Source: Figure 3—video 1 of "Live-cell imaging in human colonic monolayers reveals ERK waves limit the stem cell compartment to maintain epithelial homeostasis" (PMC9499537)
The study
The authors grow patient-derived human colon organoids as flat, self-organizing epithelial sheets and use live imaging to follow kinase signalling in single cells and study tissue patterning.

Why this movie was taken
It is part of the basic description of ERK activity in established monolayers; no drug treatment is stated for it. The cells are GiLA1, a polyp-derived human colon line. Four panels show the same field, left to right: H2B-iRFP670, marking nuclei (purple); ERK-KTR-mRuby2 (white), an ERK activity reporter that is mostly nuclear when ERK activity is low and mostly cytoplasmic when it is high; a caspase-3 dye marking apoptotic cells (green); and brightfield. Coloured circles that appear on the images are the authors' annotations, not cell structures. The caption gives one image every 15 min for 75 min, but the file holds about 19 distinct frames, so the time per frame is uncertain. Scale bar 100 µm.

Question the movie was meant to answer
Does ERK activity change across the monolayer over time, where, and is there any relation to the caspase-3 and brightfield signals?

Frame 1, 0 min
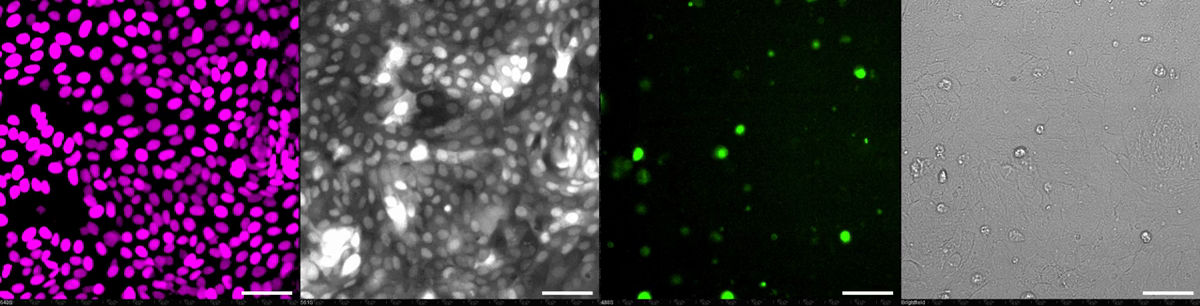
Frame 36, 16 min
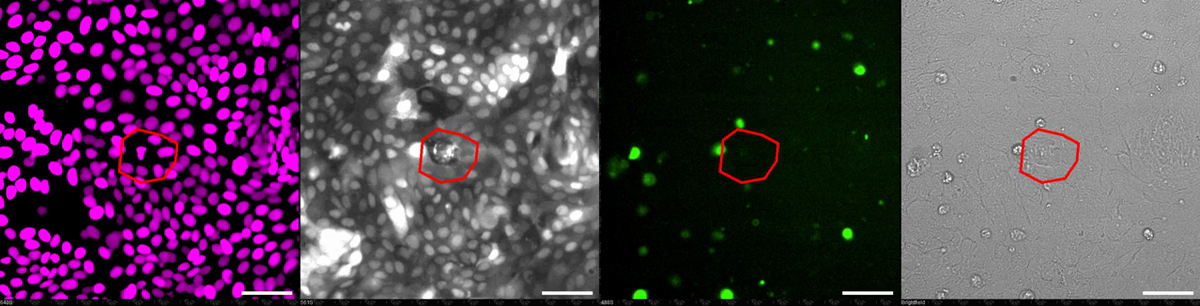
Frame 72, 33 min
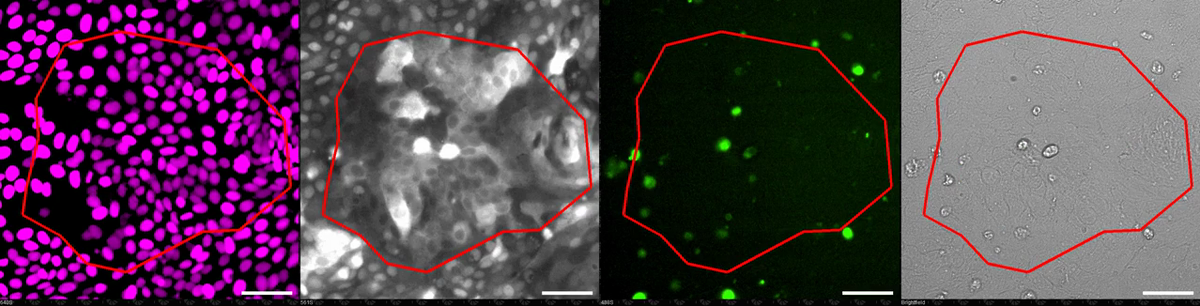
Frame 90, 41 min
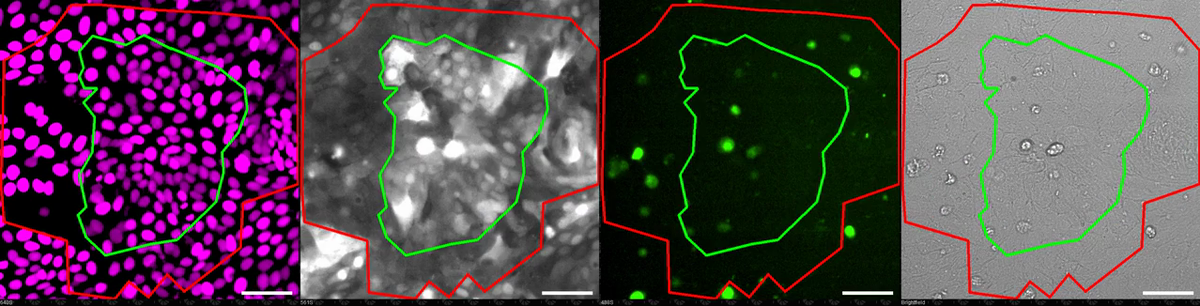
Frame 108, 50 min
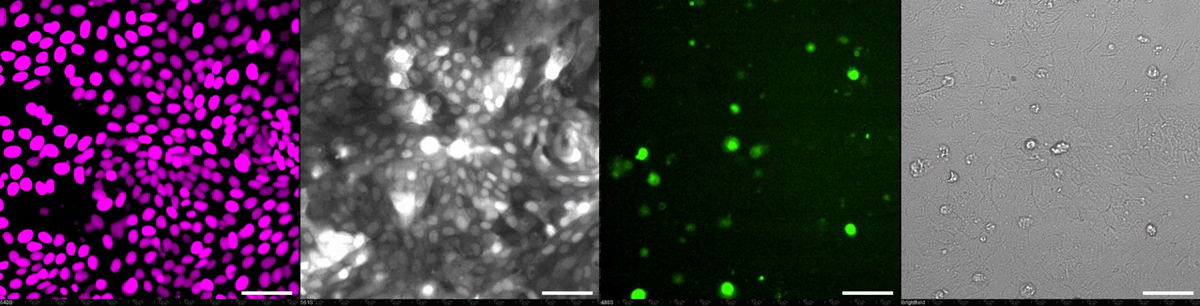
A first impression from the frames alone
The sharp front and inside-out shut-off look like a relayed, self-limiting pulse rather than one diffusing puff of ligand. Seen: nuclei change from KTR-filled to KTR-poor over only about one to two cells at the 25 min front, which cuts through the KTR-bright cluster. The active radius is roughly 60, 170 and 250 µm in successive images, then reaches the field edge. At 41-43 min inner cells re-import KTR while outer cells are still exporting it. Known: a threshold contour from one instantaneous diffusing source should slow, stall and then retreat inward from its edge, unless each cell adapts. Inference: the order of shut-off favours a cell-intrinsic timed pulse, probably with ligand relay. Diffusion plus strong adaptation remains possible at this sampling.

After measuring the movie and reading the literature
Dying cell sends out a fading ERK ring
In the one death event measured here in detail, a ring of ERK activity spreads outward and switches off behind itself while farther cells respond more weakly and usually more briefly, which argues against the simplest one-off puff of signal but does not show that cells relay it.

The mechanism cannot be settled here: ligand-null patches, flow and faster sampling are the deciding tests, and none can be run on these files. What can be settled is the pattern, for one death event followed in detail and a second seen more coarsely.

When a cell dies in this colon sheet, its neighbours switch ERK on in an expanding ring and switch it off again behind the ring. I tracked 196 nuclei and compared each with its own quiet level. The front lies about 52, 157, 234 and 322 um from the death in successive images, which the paper's own still series dates 15 min apart. At +15 min the edge is about one cell spacing wide; by +30 min the averaged edge is two to three times broader. Between +30 and +45 min, 41 of 46 cells within 200 um are recovering while 33 of 47 at 260-320 um are still rising. The inside-out order is uneven: it is clear to the left and upward, not significant to the right or down, and weak among inner cells under an absolute threshold.

A second untreated movie shows a ring with recovery from the centre outward, though with milder fading; the single gefitinib movie stays flat. A third movie could not be used.

The reader was right to doubt a single diffusing puff with a fixed threshold, which fits poorly (chi2 200). But a pulse of fixed, cell-intrinsic length fits worst of all (236-240). Overall, duration and peak fall with distance (114 cells, rho -0.45 and -0.50), although not significantly so for duration on the right side. The reader listed falling duration as a refuter; it is also what a leaky relay would give. A fading wave describes the data best, but constant-speed and square-root arrival are almost tied (71 against 77), and diffusion with adaptation and slow release (111-127) was not exhausted. Relay and adaptive diffusion remain about equally likely.

The authors already report this biology: speed, dissipation in duration and intensity, Figure 3D-F, and the inner shut-off outlined in this movie. Related waves are known in other epithelia, and patches lacking EGFR ligands have been tested in MDCK sheets.

One caution: by its scale bar, this movie's nuclei are 29 um long, against 12-13 um in three companion movies. If nuclei are the same size, distances here are overstated about 2.2-fold, and the front would move about 40 um per image (inference).

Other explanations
(1) One instantaneous diffusing puff read by a fixed threshold. For: also gives shorter, weaker responses farther away. Against: chi2 200 (2D and 3D), far-cell peak fitted at 0.05 against about 0.3-0.4 observed, and the fit needs release about 10 min after the image already showing activated neighbours. About 7%.
(2) Diffusion with sustained release and adaptation or ligand removal. For: adaptation improves chi2 to 111-127 and gives an inside-out off order; removal gives 167. Against: far cells remain under-predicted. Cell-to-cell sensitivity differences, log-sensing, and removal combined with adaptation were not modelled, so it is not excluded. About 45%.
(3) Relay with an identical, cell-intrinsic timed pulse everywhere (the reader's strongest reading). For: front faster than sqrt(time) from four radii. Against: equal-pulse models fit worst (chi2 236-240), duration and amplitude fall with distance in 114 cells, and the paper says the same. About 8%.
(4) Decremental relay. For: roughly linear front, sharp at +15 min, fading. Against: no direct test, sqrt arrival nearly tied, front broader at +30 min where a steady relay front should hold its shape. About 40%.
(5) Imaging artefact. Against: per-cell ratios, quiet before and after, H2B registered at zero shift, repeat in a second movie, flat with gefitinib. Below 2%.

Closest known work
Nearest: PMC9499537 (source, opened): same wave, speed, inner shut-off and decline with distance. What is left as new is only my model comparison (inconclusive) and the scale-bar mismatch. PMC11308913 (opened at passages): apoptosis-triggered radial ERK waves in MCF10A, mediated by MMP and EGFR; summarises Gagliardi et al. 2021, which I did not open; different tissue, no arrival-law test in the passages read. PMC7498266 (opened at passages): ADAM17-AREG-EGFR waves in neighbours of oncogenic MCF10A cells, and similar waves after spontaneous death. PMC8548211 (opened at passages): MDCK cells lacking four EGFR ligands; waves markedly but incompletely suppressed, and a WT/4KO boundary assay close to the refuting experiment the reader asks for, in another tissue. PMC7781602 (opened at passages): theory that relays outrun simple diffusion and make steep fronts; applied to neutrophils. PMC4337632 (abstract in search results only, not opened): radial cell-to-cell ERK spread in mouse skin.

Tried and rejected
First single-cell fits of diffusion against wave gave low R2 (0.42-0.57) and possible local minima, and their BIC treats repeated measures as independent; there, the equal-pulse wave was worst and diffusion intermediate. Redone on binned medians with a global optimiser, where fits still ran for a limited number of iterations. The raw radial C/N profile at +45 min is nearly flat, so one snapshot does not show inside-out shut-off; per-cell change does. The logistic fit for the image at +60 min gave no usable front (radius interval 89-317 um). fig4-video1 was searched for a better-sampled (7 min) wave, but only patches, mostly at field edges, appeared. The authors' red and green outlines were masked and not used as measurements.

